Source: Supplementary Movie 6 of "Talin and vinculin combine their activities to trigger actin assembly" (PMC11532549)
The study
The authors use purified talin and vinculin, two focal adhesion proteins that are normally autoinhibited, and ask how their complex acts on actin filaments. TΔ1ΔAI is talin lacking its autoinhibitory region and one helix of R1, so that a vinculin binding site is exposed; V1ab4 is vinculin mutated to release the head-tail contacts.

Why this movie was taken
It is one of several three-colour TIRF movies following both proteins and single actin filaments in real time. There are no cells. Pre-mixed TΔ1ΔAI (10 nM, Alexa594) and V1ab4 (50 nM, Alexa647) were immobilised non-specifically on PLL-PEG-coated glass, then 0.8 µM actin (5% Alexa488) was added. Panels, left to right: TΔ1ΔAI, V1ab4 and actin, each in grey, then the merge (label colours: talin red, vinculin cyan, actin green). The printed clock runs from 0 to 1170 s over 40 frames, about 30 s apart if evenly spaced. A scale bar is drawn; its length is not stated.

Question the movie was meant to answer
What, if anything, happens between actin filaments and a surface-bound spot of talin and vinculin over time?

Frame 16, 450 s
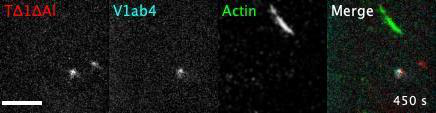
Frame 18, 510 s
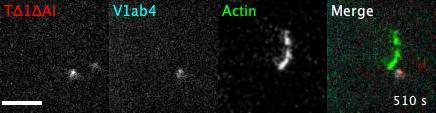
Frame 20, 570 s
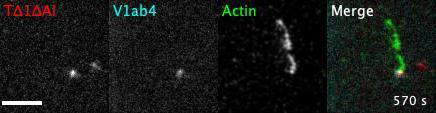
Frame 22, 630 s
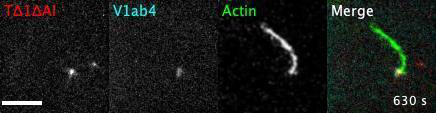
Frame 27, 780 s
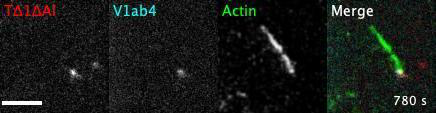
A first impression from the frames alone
Growth appears on the side away from the complex and stops only after capture. The far segment lengthens from about a quarter of a bar at 450 s to about one bar at 630 s, close to the free rate in the companion recording, and then stays flat for nine minutes. The held segment stays near 0.6 bar from before contact. Simple capping by the complex predicts that the held end grows before contact and stops at contact, and that is not what is seen. Three readings remain: the held barbed end was already blocked and the far side was only settling near the glass; the far end was barbed and later stalled by itself; or the complex holds a pointed end. Stops of barbed-end growth, including light-induced ones, are known in TIRF assays and could imitate capping.

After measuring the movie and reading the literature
Captured actin filament lengthened at its free end
In the one filament shown being caught by a talin-vinculin spot, a natural mark on the filament indicates that the gripped side kept the same length while the opposite, free side lengthened before and after the catch and then stopped, which does not fit the published label that the gripped end is the fast-growing one, although some of the gain could be filament settling onto the glass.

What cannot be shown comes first: nothing marks polarity directly, settling onto the glass is not excluded, and this is one filament (1 of 1 capture event).

Supplementary Movie 6 is presented as a talin-vinculin spot catching a filament and capping its barbed end; Fig. 4C prints a plus sign at the spot. If the gripped end were the growing one, that side should lengthen before contact and stop at contact.

I traced frames 15-40 and used the dim gap as a natural mark. The side that ends up in the complex measured 25.0, 26.0, 24.0 and 25.5 px in the four frames before contact and averaged 24.7 px late in the movie. The far side went from 7.5 to 17 px before contact and to 41 px by frame 22. Total length rises at 5.1 px per frame (95% 4.0-7.0), breaks at frame 20.9 (20.3-22.0) and then stays at 59.8 px. The first reader's pattern is therefore there, but lengthening began before capture and stopped about 40-120 s after it.

Free ends in 3 of 3 companion movies advance at 4.8-5.6 px per frame, and the authors note that pointed ends hardly grow here. They also use a stationary mark in Movie 4 to place the complex near the pointed end; only in that companion did I measure the mark. The same test on Movie 6 points against the plus sign.

Evidence against me: the gain is uneven, 3.25 px per frame before contact and then two steps of 9-9.5 px, faster than free growth, which suggests that some of it is settling. Frames 15-16 alone align better from the far end, and the tip is blurred in frames 21-23. Brighter plateau frames read slightly longer. For growth: the tip is sharp in frames 15-20, and equally dim later frames still read 57-58.5 px.

The cause of the stop is untested. No talin or vinculin spot is seen at the stalled tip from frame 25 on; frames 20-21 are obscured by the printed label, and an unlabelled cap, light damage, sticking or the neighbouring filament remain open.

Capping by this complex in general is not challenged; it rests on seed assays, formin competition and pauses. The narrow claim is that this event is better read as capture near the pointed end or side. Polarity-indifferent vinculin binding is known, so this is a new case of a known kind. A second actin colour added after capture, over many filaments, would decide.

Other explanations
1. Settling (0.25): a roughly 60 px filament, its barbed end already blocked or at the complex, enters the evanescent field over about 180 s. For: it arrives from solution; steps of 9-9.5 px/frame at f18-20 exceed the companion rate; tip blurred in f21-23; weak brightness-length trend. Against: sharp far tip in f15-20; equally dim later frames still read 57-58.5 px. Not excluded.
2. The paper's reading taken as growth at the end that meets the spot and a stop at contact (0.05). Against: held side 24-26 px in 4 of 4 frames before contact; the reversed profile fits f17-19 less well (held-aligned 0.22-0.34 against 0.72-0.82). For: f15-16 alignment is ambiguous and the two sides are nearly equal at f19 (25 and 26.5 px), so a flip cannot be strictly ruled out.
3. Barbed end capped in solution before arrival and the pointed far end growing (0.03): the rate is far too high for a pointed end.
4. The right filament continues into the left arm, so the stop is false (0.07): the left object touches the right tip in f29-30, 36, 37, 39, but is separate in f31, 34, 35, 38, 40 and makes a T-junction in f36-37. This would still put growth at the far end.
5. Breakage, annealing or other (0.02).

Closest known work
Nearest: PMC11532549 (opened, the source): same event, labelled with the opposite polarity; its Movie 4 has the complex near the pointed end and a growing far end, but as nucleation, not capture. What is left as new is one capture event in which the mark test places growth at the free end. PMC7682986 (opened, passages): activated vinculin crosslinks filaments of uniform and mixed polarity, and zippering does not affect filament dynamics; agrees with polarity-indifferent side binding, but no immobilised spot catching one filament end in the passages read. PMC7384861 (opened, passages): talin-vinculin recruit filaments to membranes; no end polarity found. PMC12757075 (opened, passages): similar assay for adherens junction proteins; no captured-filament polarity case found there. PMC3635976 (abstract only): simulated vinculin side binding and capping. Light-induced stops of labelled actin: lead from memory, not found in my searches.

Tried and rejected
F24 length (83.5 px) and f23's low-threshold length (78 px): trace runs into the printed Actin label. f39: merged with the second filament. f33 was also left out of the breakpoint fit although its length (59.5 px) is ordinary. A visible complex at the stalled far tip: not found in f22 and f25-40, by a measure that does find the captured complex; f20-21 unresolved because of the talin label. Mark-tracking control: Movie 4 landmark stays within sd 0.7 px over 26 frames while the tip advances. Rejected: that far-end lengthening began only after capture, and that the stop coincides with contact. Withdrawn from my first version: that the advance was steady, and that the fixed side was measured in all three companions.

